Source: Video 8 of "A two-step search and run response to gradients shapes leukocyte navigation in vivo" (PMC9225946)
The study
The authors use a two-photon laser to make a small wound in living, anaesthetised 3-day-old zebrafish larvae and film neutrophils before and after, to ask how the cells read a new chemical gradient and what actin networks contribute.

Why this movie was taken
It compares drug treatments. Larvae are Tg(mpx:Lifeact-Ruby): neutrophils express Lifeact-Ruby, which binds F-actin (shown in grey). LTB4 was added first to bring neutrophils into the ventral fin and make them motile. Four clips, apparently played one after another with title cards: A, DMSO (control); B, 40–50 µM CK666 (Arp2/3 inhibitor); C and D, 150 µM Blebbistatin (Myosin-II inhibitor). Each covers before and after the wound, which may lie outside the field. White arrows mark the cell to follow; a red arrow in D marks a place of interest. Two-photon projections, one every 20 s, played at 5 fps; printed clock in min:s. Scale bar 20 µm.

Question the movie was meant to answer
How do neutrophil shape, leading edge and movement compare between treatments, before and after the wound?

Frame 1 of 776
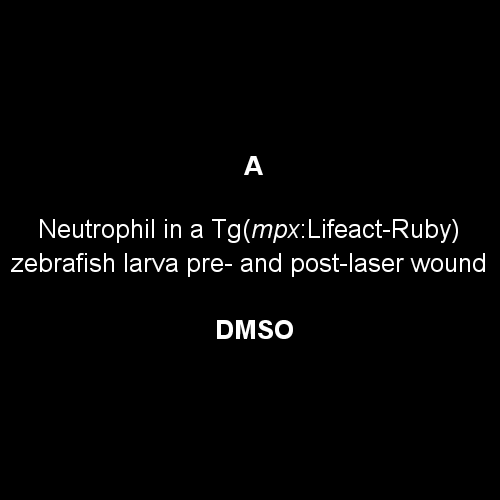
The system is the neutrophil crawling through the ventral fin of a 3-day-old zebrafish larva, a thin tissue where cells squeeze between epithelial layers and matrix. LTB4, a lipid attractant sensed through a G-protein-coupled receptor, has already drawn neutrophils there and made them motile, so the wound adds a new cue to cells that are already active rather than waking resting ones.

In neutrophils studied elsewhere, Arp2/3 nucleates branched actin that pushes out broad, splitting pseudopods at the front, while Myosin-II contracts the cortex and rear, retracting the tail and helping to keep one front dominant. Lifeact-Ruby reports where F-actin is concentrated, though not which nucleator built it or how much force it bears. CK666 therefore tests how the leading edge works with less branched actin, and Blebbistatin tests what contractility contributes to cell shape, rear release and reorientation. Inhibition is probably partial, since higher doses of either drug in a companion movie of the same study slow neutrophils down. In neutrophil-like HL-60 cells in collagen, CK666 leaves crawling intact but makes protrusions tubular and turns rarer [PMC5614560]. Both drugs bathe the whole larva, so effects on surrounding tissue are possible.

No cell is visible yet: the title card announces clip A, the DMSO vehicle control, before and after wounding. This clip should set the baseline for front shape, speed and turning against which the inhibited cells are judged.

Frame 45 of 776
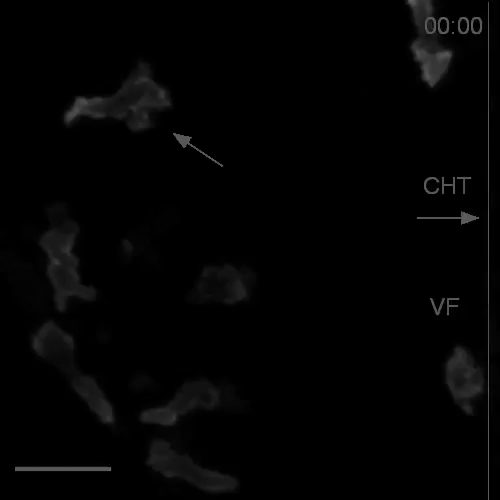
The control neutrophils are already polarised in the ventral fin at 00:00, consistent with LTB4 having recruited and activated them. Most of the eight or so cells are stretched or irregular. The marked cell is roughly 22 µm long, with one broad end split into several lobes facing the caudal haematopoietic tissue (CHT) and a narrow opposite end with Lifeact-Ruby concentrated at its tip.

The lobed end is probably the leading edge, where branched actin would extend competing pseudopods, and the narrow end the tail. Lifeact alone cannot settle this: in zebrafish neutrophils studied elsewhere, it labels F-actin at both front and rear, and a single time point shows no direction of travel. The neighbours' long axes differ, so the group shows no obvious common orientation. The whole image is dim, as if fading in, so low signal here should not be read as sparse F-actin.

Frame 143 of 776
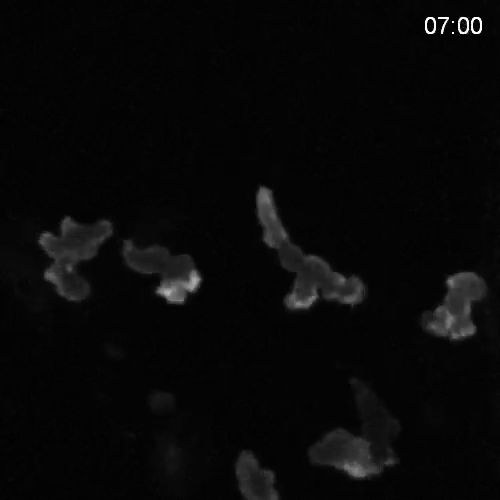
The control neutrophils are already travelling before the wound and keep choosing between actin-rich fronts. The marked cell moves lobed end first while its narrow tail, bright with F-actin at 02:20, follows at roughly 7 µm/min, which supports the earlier guess about which end leads. It first heads toward the CHT, then splits its front at about 02:40. The arm running parallel to the CHT boundary wins by 04:00 and the cell turns by following it. This turn precedes the laser wound (LW), marked at 05:00 in the ventral fin at or beyond the field edge, so the cell's course cannot be credited to the wound alone.

After LW the tail stays anchored by a thin fibre until about 06:00 while the front advances. The cell stretches to about 35 µm as a chain of rounded beads joined by narrow waists, probably from squeezing through tissue gaps or from successive protrusions. The rear then comes free, and by 07:00 the front has forked into two arms, both tipped with Lifeact-Ruby. Several neighbours now concentrate F-actin on their wound-facing side, a shared bias absent at 00:00, so wound signals have probably biased Arp2/3-driven protrusion. The marked cell still averages about 8 µm/min, suggesting steering more than acceleration so far.

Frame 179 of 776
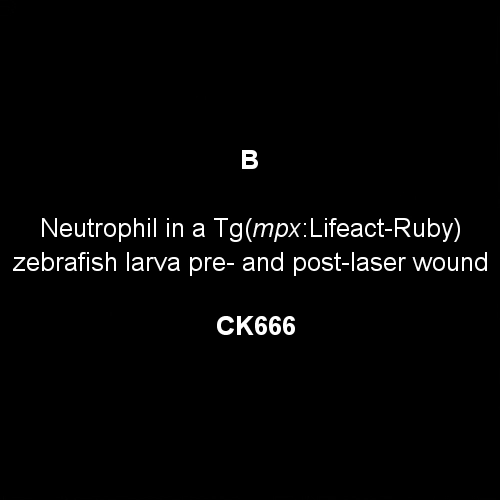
The control neutrophil resolves its split front by letting one arm win, and then splits again. By 07:40 the arm lying farther from its tail has widened and carries the strongest Lifeact-Ruby at its rim, where the movie labels "Front", while the other arm has thinned. By 08:00 the losing arm has gone and the cell is a plain tail, body and front. The winner probably holds more Arp2/3-driven assembly, with Myosin-II pulling in the rear, though Lifeact shows neither directly.

The choice does not last. At 08:20 a new side lobe stands where the flank was smooth 20 s earlier, and by 09:00 the front is forked once more, with one arm pointing straight on and a rounded one to the side. With its rear freed, bright at the tip at 08:20, the cell covers about 22 µm between 07:00 and 09:00, roughly 11 µm/min and faster than before. The star-shaped neighbour has meanwhile elongated with a lobe toward the wound. Control steering thus looks like repeated splitting and selection, each round taking about a minute.

Clip B now begins with CK666. If branched actin builds these competing arms, they should become fewer or narrower; no treated cell is visible yet.

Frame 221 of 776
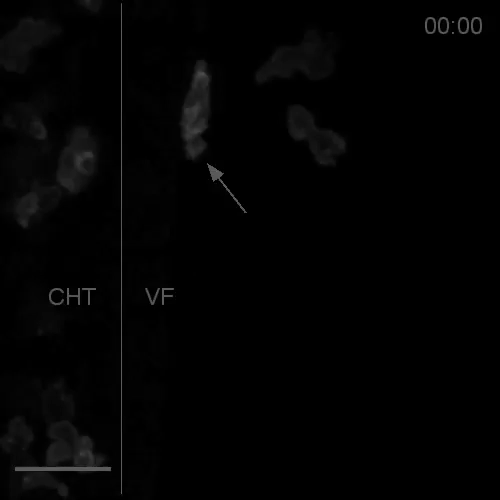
CK666-treated neutrophils can still polarise and occupy the ventral fin, so reduced Arp2/3 activity has not left them uniformly round. Before the wound, at 00:00, the marked cell is a slim spindle about 21 µm long and 6 µm wide. It is about as long as the marked control cell but lacks that cell's broad, multi-lobed end. One end tapers, and the other carries a small knob beyond a slight constriction.

This fits the prediction of fewer competing arms, with elongation probably sustained by unbranched actin, Myosin-II contraction or residual Arp2/3 activity. Squeezing through a narrow tissue gap could also make a cell this slim. The two fin neighbours weaken any simple rule: one is broad and irregular at one end, the other has two lobes joined by a waist.

Lifeact-Ruby marks no clear front in the marked cell, and the dim fade-in prevents comparing F-actin levels with control. Direction and speed need later frames.

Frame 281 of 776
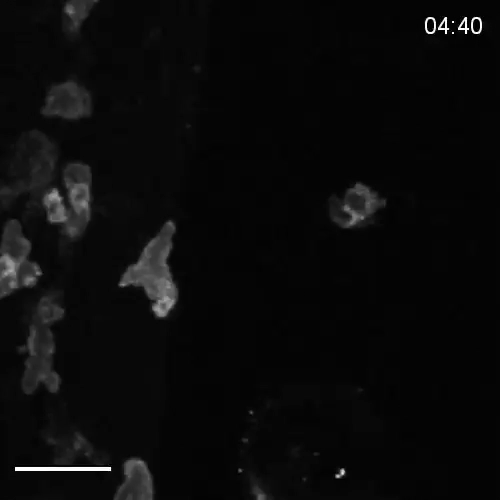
CK666 has not stopped these neutrophils from crawling. The marked cell advances about 35 µm in 4 min 40 s, roughly 7 µm/min and close to the control's pace, but in a stop-and-go way. Its knobbed end, which I could not assign earlier, proves to be the front.

From 00:20 the spindle shortens and rounded buds edged with Lifeact-Ruby swell from its flank, on the side away from the CHT and behind the knob. While these buds last, from 00:40 to 01:40, the cell barely moves. They are drawn in by 02:20, and the cell then bursts forward at about 15 µm/min. Protrusion off the line of travel thus seems to compete with advance. It is a wedge with short, bright points at the front by 03:00, and by 04:40 it has a pointed side arm toward the CHT plus a round, F-actin-rich front knob. A fin neighbour also forms a round bulb, then loses its tail and compacts. Myosin-II pressure could be pushing out bleb-like buds, and residual Arp2/3 could contribute. The control cell's rounded beads after wounding show that a round outline alone does not identify a bleb. The side arm weakens the prediction of fewer competing arms.

Specks in the fin at 04:40, absent earlier, may mark the new wound; the cell's course predates them.

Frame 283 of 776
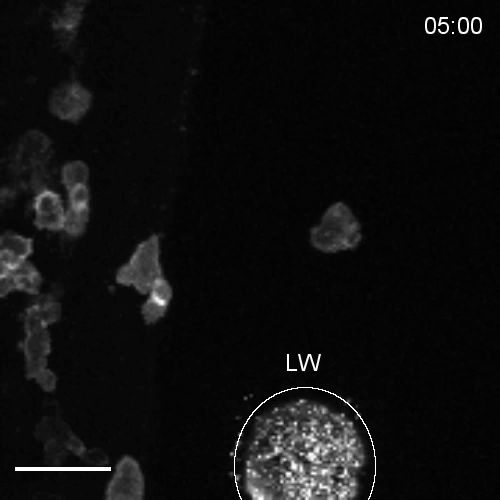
The laser has now torn a roughly 29 µm wound (LW) in the fin, some 27 µm from the marked CK666-treated neutrophil. The speckled glare inside it is probably emission from damaged tissue, not neutrophil F-actin. The specks at 04:40 lay around this same rim, so they probably belonged to the wounding.

The marked cell reorganises its front more than it advances. Where the F-actin-rich knob ended the cell at 04:40, a rounded lobe with weak Lifeact-Ruby now forms the tip, separated by a bright F-actin band at the neck. The side arm persists and the rear draws in slightly. The lobe fits a bleb: Myosin-II pressure would push membrane past the old cortex, leaving that cortex behind as the band. A contracted ring, or squeezing through a tight gap, could look similar.

The front already pointed this way and the neighbours show no shared turn, so this single interval cannot show a wound response.

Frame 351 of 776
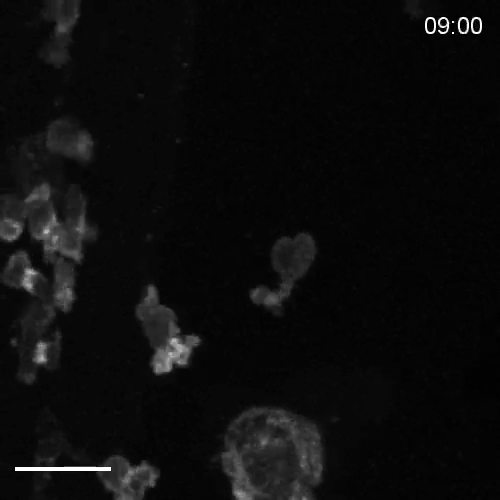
The CK666-treated neutrophils now orient toward the wound, so this degree of Arp2/3 inhibition has not abolished gradient reading. The response is delayed. The marked cell almost stalls until 07:00, at about 1.4 µm/min, then moves at about 5 µm/min, and its gap to the wound falls from about 27 to 15 µm by 09:00. The nearest neighbour, compact at 05:00, first buds on sides not facing the wound. From 07:20 it sends out a ragged, spiky front woundward, which becomes a thin neck with a knob by 09:00. Another fin cell gains an F-actin-rich lobe on its wound-facing side.

The marked cell's pale tip refills with Lifeact-Ruby within 20 to 40 s, by 05:20 to 05:40, as expected if a bleb rebuilt its cortex, though a pseudopod filling with new actin could look the same. During the stall the cell is a dim rear sac joined by a narrow waist to this bright, budded front, and the sac collapses forward as movement resumes at about 07:40. At the labelled "Front", 08:20 shows rounded, bright-rimmed lobes, and 09:00 shows a knobbly main lobe plus a narrow side arm. Competing protrusions therefore persist but are smaller and lumpier than the control's broad arms. Myosin-II pressure, linear actin or residual Arp2/3 could drive them.

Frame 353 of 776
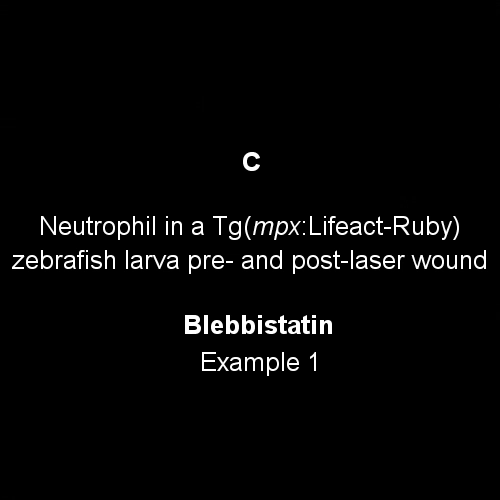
The system now switches from neutrophils with reduced Arp2/3 activity to neutrophils with inhibited Myosin-II, in a different preparation. No Blebbistatin-treated cell is visible yet, and the CK666 cells show nothing beyond their state at 09:00, so whether the marked cell reached its wound stays unknown.

In studies elsewhere, Blebbistatin holds Myosin-II in a state that binds actin only weakly, so the cortex loses contractile tension while Arp2/3 can still build branched networks. If contraction retracts the tail and helps one front suppress its rivals, these cells should trail longer rears, keep several arms for longer and perhaps advance more slowly. Rounded, pressure-driven buds like those suspected under CK666 should become rarer, although this clip cannot show what drove the buds in that one. F-actin-rich fronts that still turn toward the wound would suggest that gradient reading needs little contractility.

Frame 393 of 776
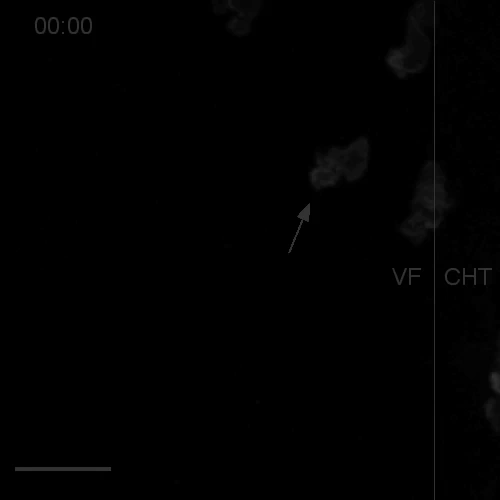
Neutrophils with inhibited Myosin-II still keep an asymmetric actin network in the ventral fin, so reduced contractility has not left them uniformly round. At 00:00, before the wound, the marked cell is about 15 µm long, shorter than the marked cells under DMSO or CK666, with two lobes joined at a slight waist. Lifeact-Ruby is strongest around the lobe facing away from the CHT, and a neighbour at the fin boundary has a similar F-actin-rich end. These ends are probably fronts built by Arp2/3, but could be rears, since Lifeact labels both.

The predicted long tail is absent here, though a cell needs to travel before failed retraction would show. The cell straddling the boundary has several F-actin ridges across its body, perhaps folded protrusions. The marked cell's rounded, bright-rimmed lobe also warns that such outlines alone do not prove Myosin-driven blebbing, weakening that reading of the CK666 buds, unless some Myosin-II activity remains.

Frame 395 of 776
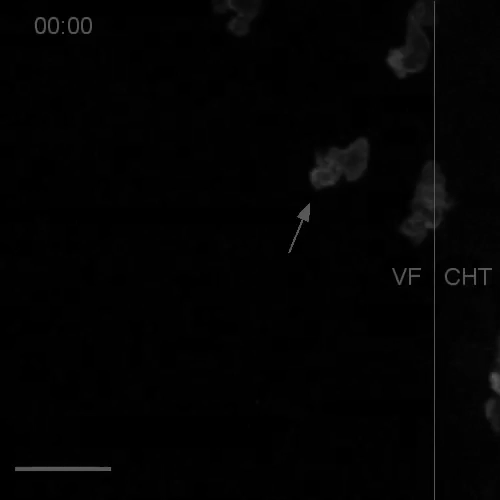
The Blebbistatin-treated neutrophils have not changed. The clock still reads 00:00, and the cells keep the same outlines and positions. Lifeact-Ruby brightens in step with the printed labels as the clip fades in, so this is not new actin assembly, and it says nothing yet about whether Myosin-II inhibition slows crawling or tail retraction.

The clearer view does sharpen the polarity of the starting cells. The marked cell's CHT-facing lobe has a dim interior inside a thin F-actin rim and is probably the cell body, while the opposite lobe holds denser, uneven F-actin with a small ragged projection beside it. The neighbour at the fin boundary shows a similar split between dim body and F-actin-rich end. This fits a front still assembling actin with little contractility, but only movement can show which end leads.

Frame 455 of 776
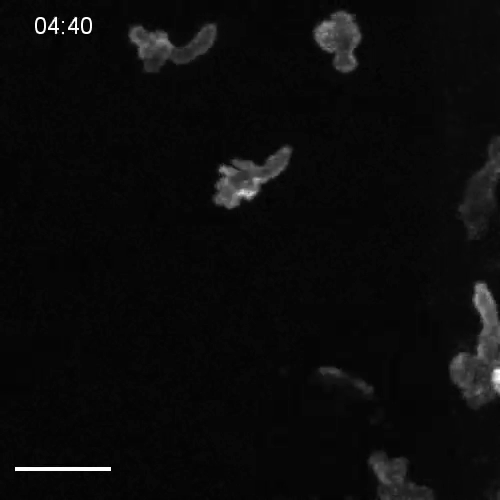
Neutrophils with inhibited Myosin-II still crawl, with F-actin-rich ends leading, which settles the earlier question of front and rear. The marked cell travels by splitting its front and choosing. At 00:20 to 00:40 the front divides into two opposed arms, and the one running parallel to the CHT boundary wins, drawing the compact cell out to over 20 µm by 01:20. At 01:40 to 02:20 that front divides again and the arm pointing back wins, so the cell makes a U-turn. Control-like splitting and selection therefore survive with weak contractility. The detour cuts net progress away from the CHT to about 4 µm/min, although the path speed is nearly 6 µm/min, moderately below the control and pre-wound CK666 cells at about 8.

Its rear partly fits the prediction. It trails as a smooth tube, hooked because the rear follows the front round the bend, and weak contraction may retract it poorly. Two neighbours show similar tubular rears, but the marked cell's hook has straightened by about 03:20 and its tail does not keep lengthening.

The front stays subdivided, with a cluster of rounded buds at 03:00 and ragged fingers at 04:40, when Lifeact-Ruby is brightest at its side. Arp2/3 probably builds these several protrusions. The buds again weaken the case for Myosin-driven blebs under CK666, unless residual Myosin-II remains.

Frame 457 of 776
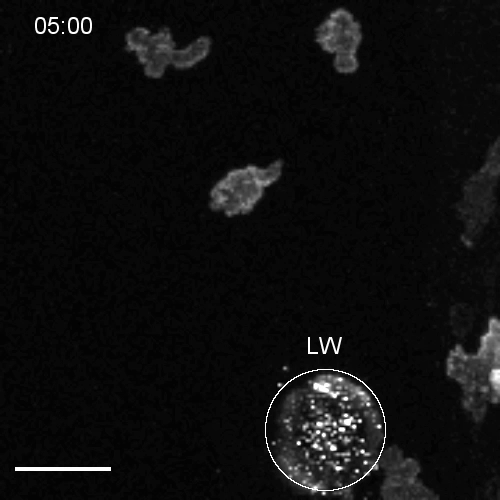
The laser has now opened a roughly 25 µm wound (LW) in the fin, about 36 µm to the side of the marked cell's path. This gives the Blebbistatin-treated neutrophils a cue they would have to turn toward. The speckle is probably damaged tissue, and a thin arc present at 04:40 lies along the same rim, so wounding may have begun by then.

The marked cell compacts rather than advances. Its tail tip draws in about 3 µm while its front gains about 1 µm, and the ragged fingers give way to a rounded body edged with small points and buds. Its front still faces away from the CHT, so no wound response shows yet.

Two neighbours also shorten their tubular rears. Retraction therefore persists under Myosin-II inhibition, weakening my reading that the rear retracts poorly. Residual Myosin-II, membrane tension or actin disassembly could drive it. The lost bright F-actin patch is less telling, because image texture also changes here.

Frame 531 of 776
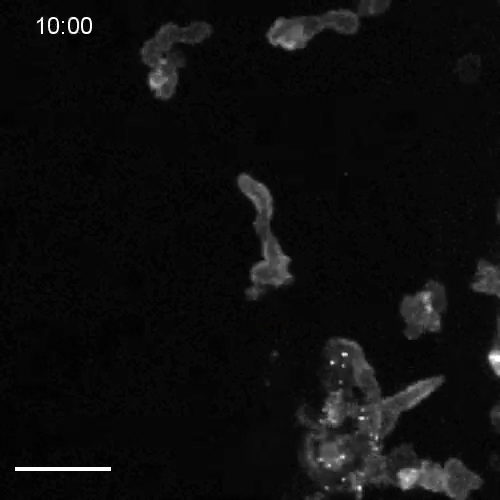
Neutrophils with inhibited Myosin-II still read the wound gradient and can reach the damage. The marked cell's body stays put for about 3 min after LW while a bright Lifeact-Ruby patch flickers along the wound-facing side of its old front from 05:40. By 06:40 to 07:20 the patch has grown into a side arm, which first points toward the CHT and then bends woundward by 07:40. From 08:20 the body pours into this arm at about 6.5 µm/min as the old front is absorbed, and by 09:20 the gap to the wound has fallen from about 35 to 15 µm, partly because the wound rim also spreads. The cell thus turns by building and steering a new front. Other cells send F-actin-rich ends woundward and one contacts the wound at about 08:40, but another in the fin stretches sideways, so steering is not uniform.

The marked cell now stretches to nearly 30 µm, its small, divided "Front" leading a smooth, curved tube. This restores some support for impaired rear retraction: Arp2/3 probably drives the front forward while weak contractility lets the rear lag. The control cell also stretched like this before its rear came free, however, and here the tail tip advances about 3 µm in the last 40 s while the front gains less, so retraction is at most slowed.

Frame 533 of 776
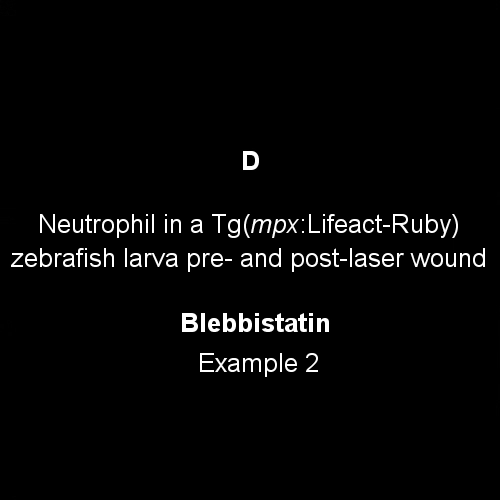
Myosin-II remains the inhibited component, but the system passes to a second Blebbistatin example with no cell yet visible. The first marked neutrophil had not reached the wound when its clip ended at 10:00, so that clip shows it turning and approaching but not arriving. Its rear was still a long, smooth tube behind a small, lobed front.

A second example matters because one cell cannot separate a drug effect from the shape of the tissue gap it crawled through. If weak contractility is the cause, the new cell should also trail a lagging rear and keep a subdivided, F-actin-rich front while still orienting toward its wound. A compact cell with a prompt tail would point instead to local confinement, uneven drug access or residual Myosin-II. Even agreement would rest on few cells, and cannot exclude Blebbistatin acting on the surrounding fin tissue.

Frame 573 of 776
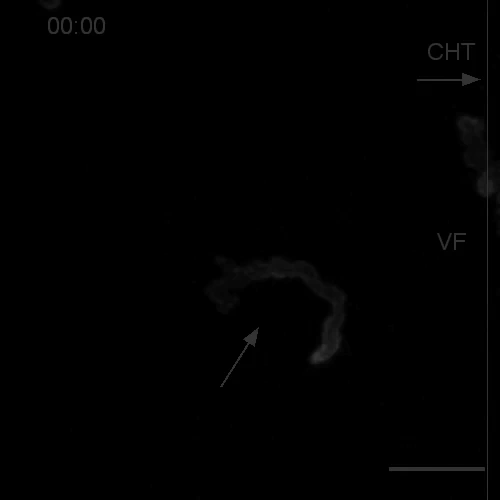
The second Blebbistatin-treated neutrophil is already drawn out before any wound, as expected if weak Myosin-II contraction lets the rear lag. At 00:00 the marked cell follows an arc about 45 µm long but only about 4 µm wide, roughly twice the starting length of the marked DMSO and CK666 cells and three times that of the first Blebbistatin cell. The control cell did stretch to about 35 µm after its wound, but only briefly, so how long this shape lasts will matter more than its length. The curved tube probably preserves an earlier turning path, although a curved tissue gap could mould the same shape.

One end, facing away from the CHT, splays into several ragged lobes and is probably a subdivided front. Lifeact-Ruby is strongest at the opposite, blunt tip, which would then be an F-actin-rich rear that contracts poorly. In the first example, however, F-actin-rich ends led, so the polarity could be reversed until the cell moves. The neighbour at the fin boundary appears shorter, so extreme elongation is not uniform under this drug.

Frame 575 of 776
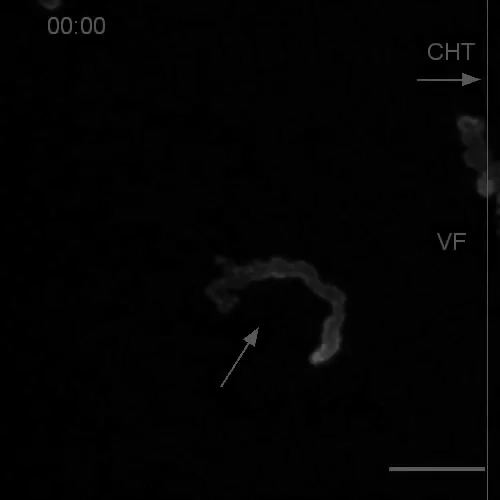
The second Blebbistatin-treated neutrophil has not moved or remodelled. The clock still reads 00:00, and its outline is unchanged while Lifeact-Ruby brightens together with the printed labels as the clip fades in. This is not new actin assembly, and it does not yet show which end leads or whether the rear lags.

The cell's actin pattern is the same but easier to read. The splayed end divides into a larger arm that curls back and a smaller projection, both weak in Lifeact-Ruby, while signal is strongest at the blunt opposite tip. Along parts of the tube the edges look brighter than the interior, which fits a cortical F-actin shell that persists with Myosin-II inhibited. A cortex can therefore probably hold this drawn-out shape without contracting enough to shorten it, though tissue confinement remains possible.

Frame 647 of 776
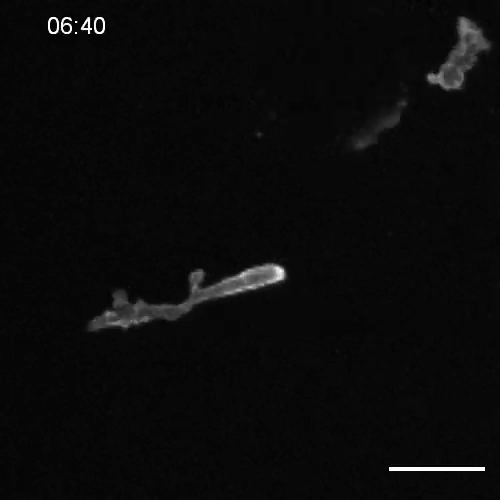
The second Blebbistatin-treated neutrophil crawls with its splayed end leading, so the blunt, F-actin-rich tip is its rear, as guessed. Front and rear each advance at roughly 4 µm/min, slower than control, and the cell stays more than 40 µm long. The rear is therefore far behind but keeping pace, which corrects my idea of a steadily failing tail: weak Myosin-II contraction probably sets a longer length without stopping retraction. The rear slides forward along the curved tube, which straightens as the bend is used up, consistent with the tube recording an earlier path.

The front keeps putting out side arms and is slow to clear them. A stalked arm stands beside the front by 00:40 and is only a thread at 02:40. The front then broadens and divides by 03:20. One arm leads, while the other rounds into an F-actin-rimmed knob on a side stalk that stays nearly in place and has only shrunk by 06:40. Losing arms thus linger for two to more than three minutes, against about one in the control, as expected if weak contractility prolongs competition.

The neighbour at the fin boundary also draws out a long rear before compacting by about 06:00. A new hazy streak between the cells may mark the wounding, but the marked cell shows no turn.

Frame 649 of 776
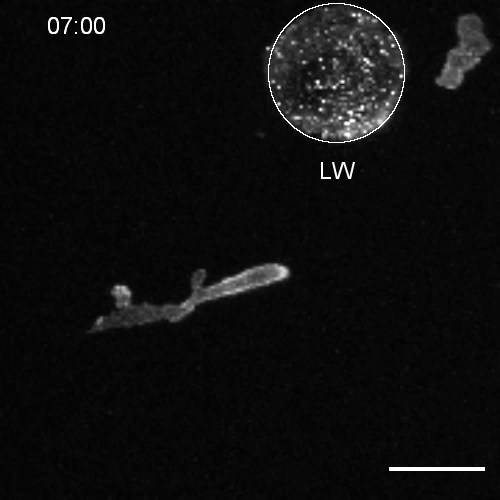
The laser wound (LW) gives the second Blebbistatin-treated neutrophil a cue from behind. The roughly 28 µm wound lies about 27 µm from its F-actin-rich rear but some 60 µm from its leading tip, so the cell must turn its front or reverse polarity to respond. The hazy streak at 06:40 lies along the new rim, supporting the guess that wounding had begun.

The marked cell has done neither yet: it stays over 40 µm long, its blunt rear keeps the brightest Lifeact-Ruby, and its front makes no clear advance. The front's wound-side lobe now stands out as a brighter knob on a narrow stalk, while the older stalked lobe further back shrinks. The brighter knob could become a new front, probably through Arp2/3 assembly, but it predates LW and could equally be a lagging remnant.

The neighbour, about 7 µm from the rim, draws in its small wound-facing bud, so proximity has not produced immediate protrusion. Fainter F-actin edges are less telling, because image texture also changes.

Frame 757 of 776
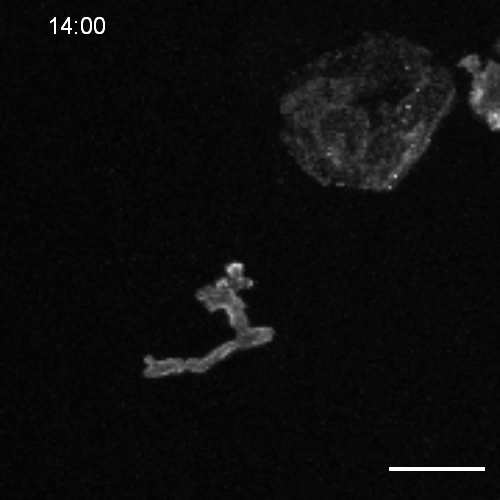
The second Blebbistatin-treated neutrophil responds by neither turning its old front nor reversing. It builds a new front from mid-body, on the side facing the wound. Until 09:20 it hardly moves apart from shared tissue drift. The older stalked lobe is absorbed by about 08:20, leaving an F-actin spot at its site, while the rear's bright cap fades. At 09:40 a second spot with a thin spike appears about 5 µm closer to the old rear. Both spots coexist until 10:40, then only the spike thickens, and by 11:40 it is an F-actin-rich arm about 8 µm long. The lobe's remnant therefore did not become the arm. The front's brighter knob dwindles too, so my guess that it might become the new front was wrong.

By 14:00 the arm reaches about 14 µm and splits into a broad lobe and bright-tipped buds. The old rear shortens by about 8 µm toward the arm's base and loses the rest of its cap, while the old front draws in slightly and becomes a long tail. Wound signals probably drive local Arp2/3 assembly, with weak contractility failing to suppress side protrusions. Rear F-actin weakens before the new arm appears, so loss of rear identity may help open this flank. Gradient reading persists, but repolarisation takes minutes and the cell remains branched, some 23 µm from the wound.

